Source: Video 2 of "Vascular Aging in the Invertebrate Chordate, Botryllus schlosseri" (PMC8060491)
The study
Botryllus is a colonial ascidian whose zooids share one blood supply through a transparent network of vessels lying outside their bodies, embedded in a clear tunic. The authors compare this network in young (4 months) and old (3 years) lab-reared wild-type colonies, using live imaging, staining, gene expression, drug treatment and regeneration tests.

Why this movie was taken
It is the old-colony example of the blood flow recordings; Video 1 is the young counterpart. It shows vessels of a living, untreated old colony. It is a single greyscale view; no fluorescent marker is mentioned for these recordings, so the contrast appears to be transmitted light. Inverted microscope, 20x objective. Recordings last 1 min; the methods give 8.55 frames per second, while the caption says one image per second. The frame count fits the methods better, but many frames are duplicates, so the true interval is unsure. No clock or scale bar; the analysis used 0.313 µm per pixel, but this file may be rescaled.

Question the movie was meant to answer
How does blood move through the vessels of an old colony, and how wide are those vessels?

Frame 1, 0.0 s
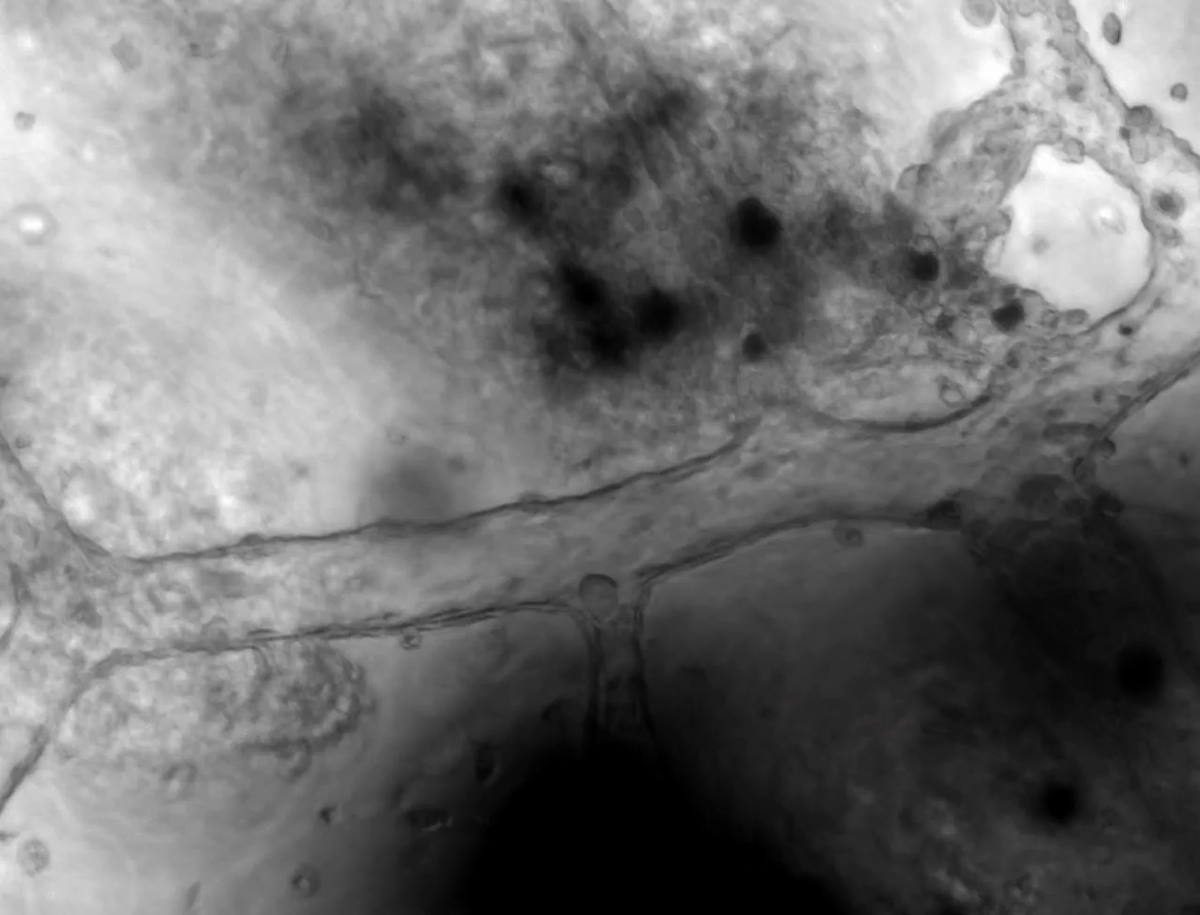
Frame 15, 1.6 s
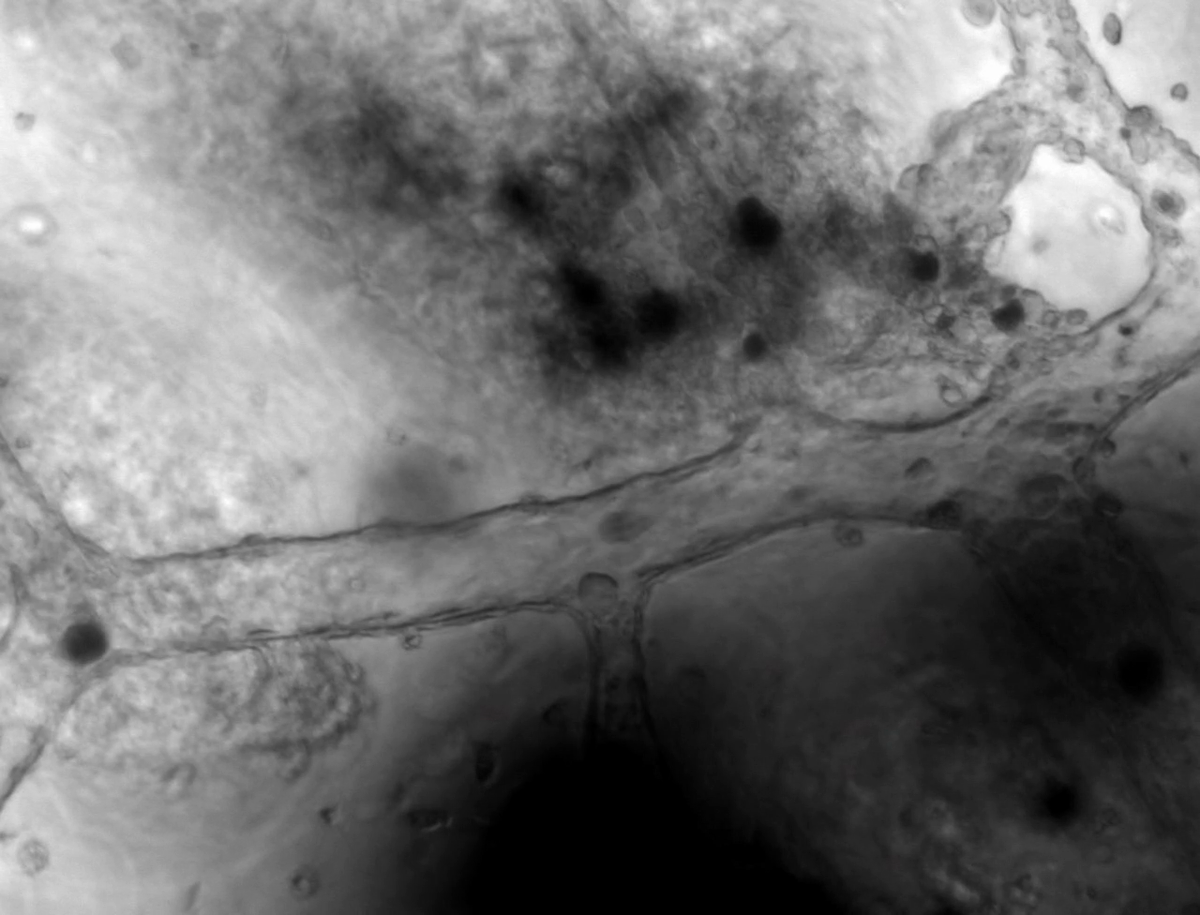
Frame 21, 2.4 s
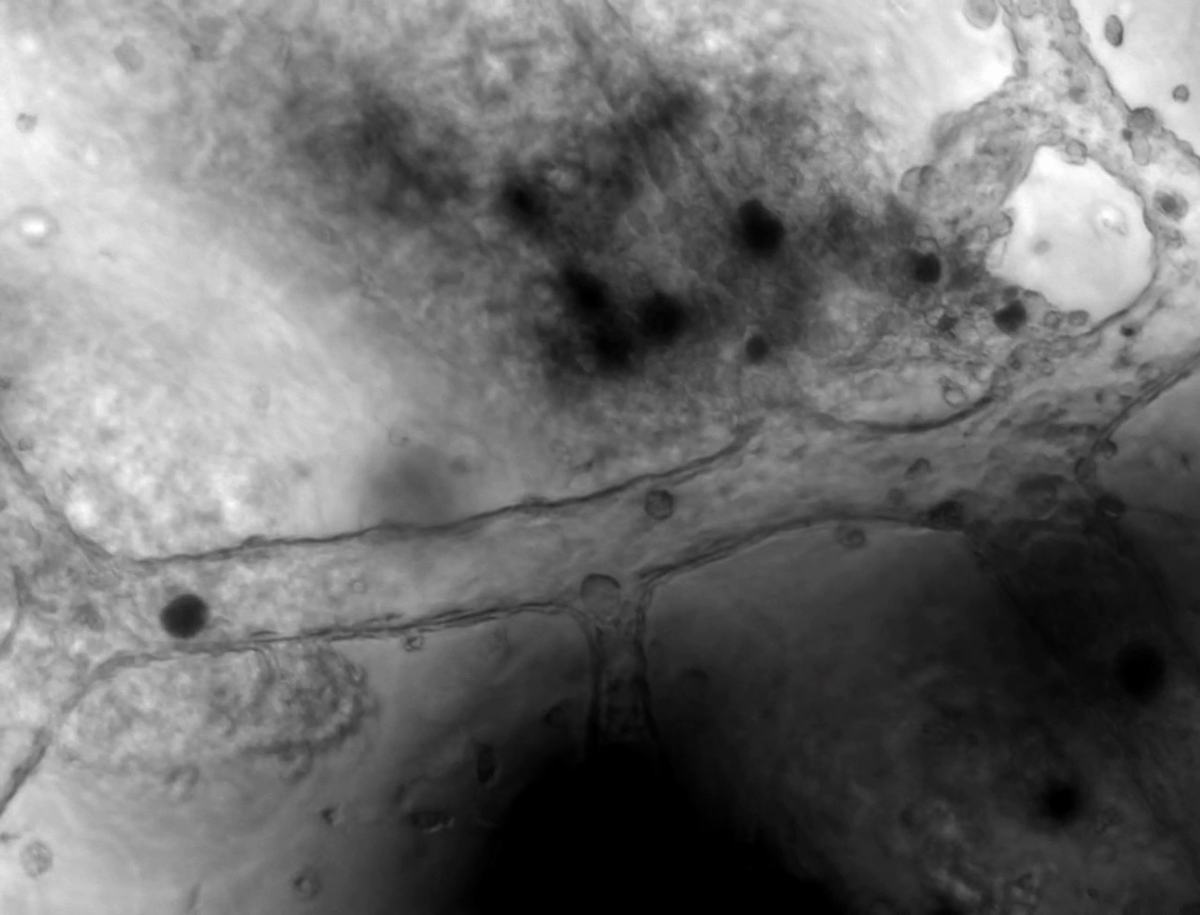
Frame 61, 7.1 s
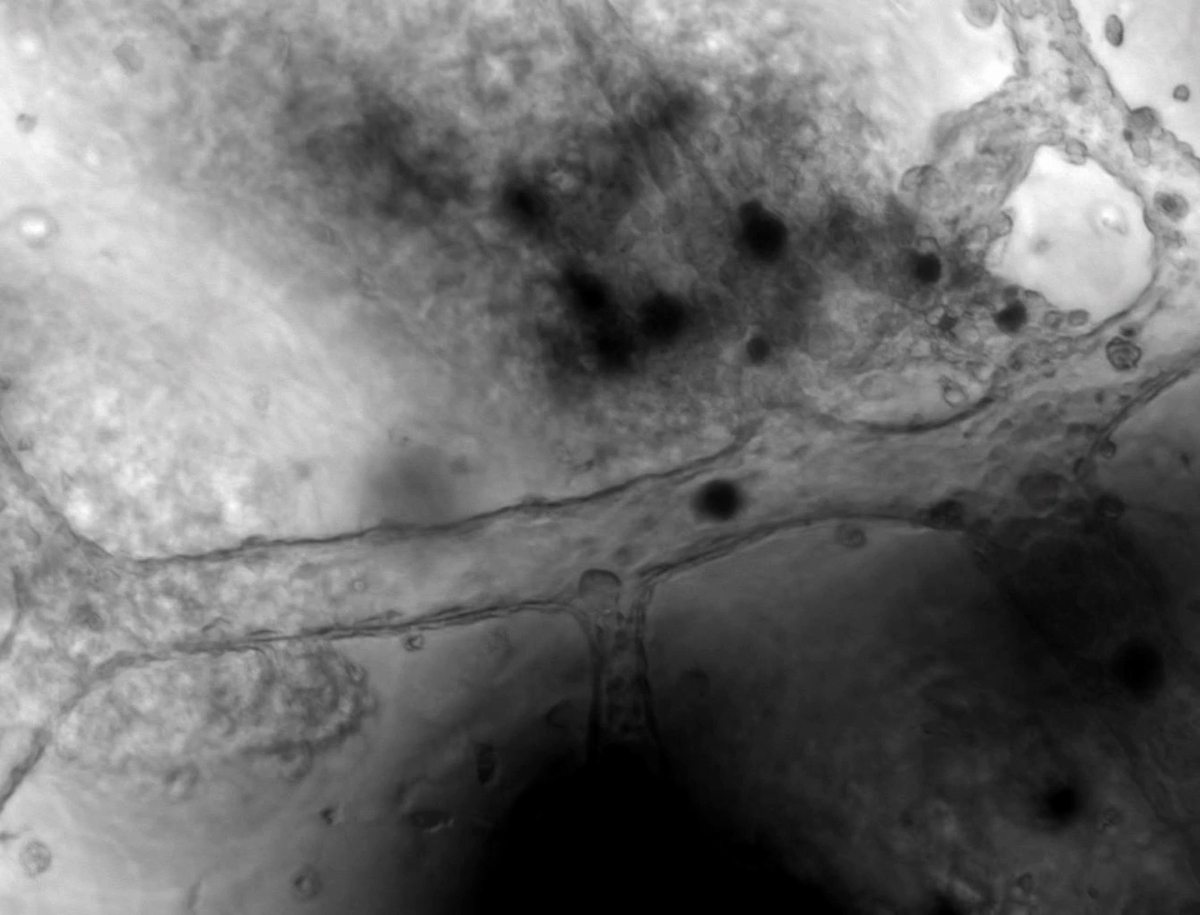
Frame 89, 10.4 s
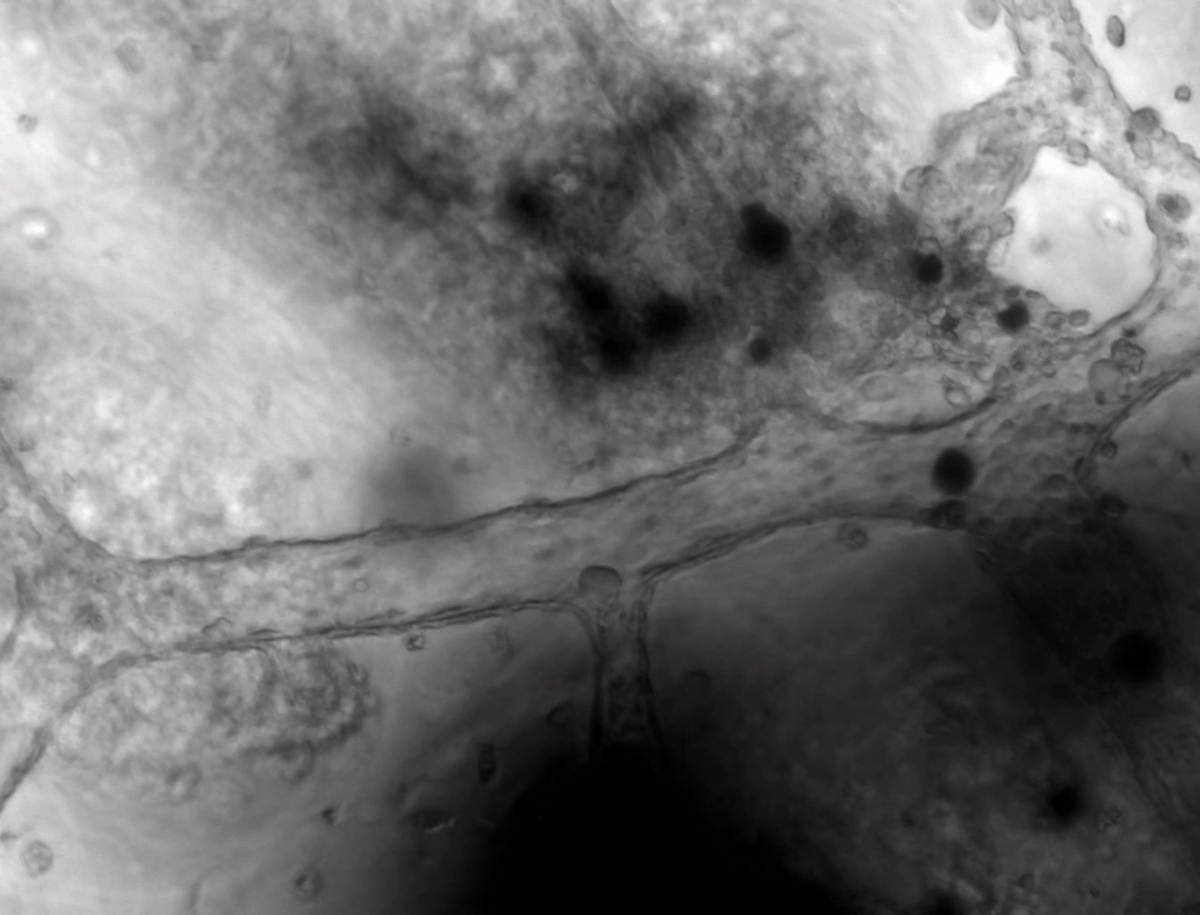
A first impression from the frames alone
A pigmented body moves only toward the island, through every blood reversal, and changes shape on the way. Seen: the body ends nearly two of its own diameters closer to the island. It creeps from the start, keeps creeping the same way during the backflow of about 24-36 s, covers more than half its path between about 36 and 49 s while trunk blood runs toward the island, and is almost still after about 53 s. Fixed pigment cells beside the island do not move, and a smaller dark cell a few diameters away goes toward the island and then back. From about 17 to 33 s the body is teardrop-shaped, with the point on its trailing side; it is round again by about 49 s. Inference: simple drift of the tissue does not fit, and passive carriage by reversing blood should give backward steps. The motion looks rectified, as in a cell or clump squeezing through a narrow channel that lets it go one way, or held by friction against backflow. Crawling is possible but quick for it. The apparent second tail toward the island's far side at 41-48 s is probably a stationary dark patch it touches, so it should not be counted as shape change.

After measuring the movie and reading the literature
A still blood channel starts, then stops again
In an old sea-squirt colony, a large pigmented cell or clump crept slowly for about 34 seconds, then jumped forward with other blood cells along a hidden channel that had shown no quick flow, and stayed put when a cell ahead of it later moved back.

What cannot be settled comes first. Nothing marks the vessel lumen or depth, pressure was not measured, and there is one body and one fast episode. Carriage by blood is supported only for the fast phase; for the slow phase the test came out against it.

The movement is real. The pigmented body ends about 89 px, or 2.1 final diameters, nearer the island, while fixed cells there move at most about 7 px.

It is two motions. In frames 25-289 the body creeps 27 px while tissue shifts the same way. A local fit removes about 9 px, leaving about 18, including a small advance during trunk backflow. A patch farther left moved nearly as much as the body, so this residue is uncertain. Channel patches upstream did not creep along, though several tracked poorly. The cause of the creep is open. From about frame 295 the body breaks away and moves about 60 px more in steps, stopping near frame 451, while tissue first holds and then recoils.

The reader missed the setting. A narrow band along the body's line shows no quick motion in frames 30-290 and strong motion afterwards. Motion begins at frames 297-321 near and ahead of the body, later upstream. Three of three strong tracks ahead run toward the island; one starts clearly ahead of the body and two at its front edge, so passing is not shown. Cells arriving from behind slow behind it by about frame 460. The likeliest account is a fine blood channel that stood still, discharged once, and stopped.

The "through every reversal" reading is therefore only partly supported. In the first backflow the channel had no quick flow, just as in the earlier forward surge, so that reversal was no test. But at frames 460-478 one cell ahead stepped back about 20 px while the body stayed. This favours some hold on the body, once. Whether it plugs the channel is untested, and a simple end of drive would look similar. The second trunk surge overlaps the start, yet upstream motion continued when the trunk was nearly still.

The teardrop is weak evidence: its lobe is there in frame 1, two overlapping cells could give it, and focus changes.

In the one other movie opened, a young side branch is also intermittent, without a stuck body; nothing here speaks to ageing. The paper plots flow and reversals and only speculates about sticking pigment cells. The mass could be a cell-packed ampulla as in its Figure 1F. Transient stalling with cell plugging is known in mouse brain. This is one unlabelled case of a known kind.

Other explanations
1. Body as plug, squeezing through and reseating. FOR: trailing lobe, cells slowing behind it, little forward motion ahead after about frame 380. AGAINST: no cell was seen passing it from rear to front, so I withdraw 'overtaking'; a translucent cell merely sits beside its front in frames 306-342; the lobe is there from frame 1; flow may have ended with the drive. About 0.25, a sub-case of the best explanation.
2. Rectified motion, held against backflow (the reader's idea). FOR: slow advance during backflow; it stays put while 1 of 1 cell seen moving back ahead of it does so. AGAINST: the channel showed no quick flow in the first backflow, so that reversal does not test it. About 0.2; may coexist with carriage.
3. Crawling. FOR: slow creep not shared upstream. AGAINST: in the fast phase neighbours move together, some faster. About 0.03 for the fast phase, about 0.15 for the slow one.
4. Tissue drift, focus or uncovering. FOR: explains one third of the slow phase, or nearly all with the patch farther left as reference; focus changes. AGAINST: tissue is still in frames 295-360 and then reverses while the body advances. Slow phase only, about 0.5 as its main cause.
5. Shape change from two overlapping cells, tilt or focus. About 0.5; not separable here.

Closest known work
Nearest opened: PMC8962364 (passages): transient interruption of flow in mouse brain capillaries, with leukocyte plugging contributing. Same: flow stops and starts in a fine channel with cells. Different: mammal capillary; plugging measured there, only possible here. Left as new: one such event in a Botryllus channel, with a pigmented body.
PMC8060491 (passages): same movie; sticking pigment cells proposed as a possibility, reversals reported.
PMC9720745 (passages): Botryllus ampullae fire rhythmically and contractions are recorded; a possible driver.
PMC5160921 (word search only; abstract): periodic heart reversal in Corella.
PMC4173039 (passages): colony-wide flow stop after ablation.
PMC9204343 (abstract in search only): recanalization of microsphere-plugged capillaries in mice; not opened.

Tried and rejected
Withdrawn after checking: 'cells overtake the body' (a check shows tracks starting at or ahead of its front edge) and 'no cell goes back' (a check shows one). Failed or limited: sheared-correlation trunk velocity locked on zero; threshold 45 merged the body with a patch at frames 331-391 (lower thresholds); first tissue tracks hit the search limit (redone); upstream patch tracking is poor, and in the frame 289-361 control only the patch beside the body tracked well (+23 to +29 px against 28.6, correlation 0.86-0.94); fixed-window tracking missed the returning cell. Rejected: drift for the fast phase; a second tail. Image jumps near frames 19-24 and about every 30 frames are shared by the picture, so tissue subtraction starts at frame 25.

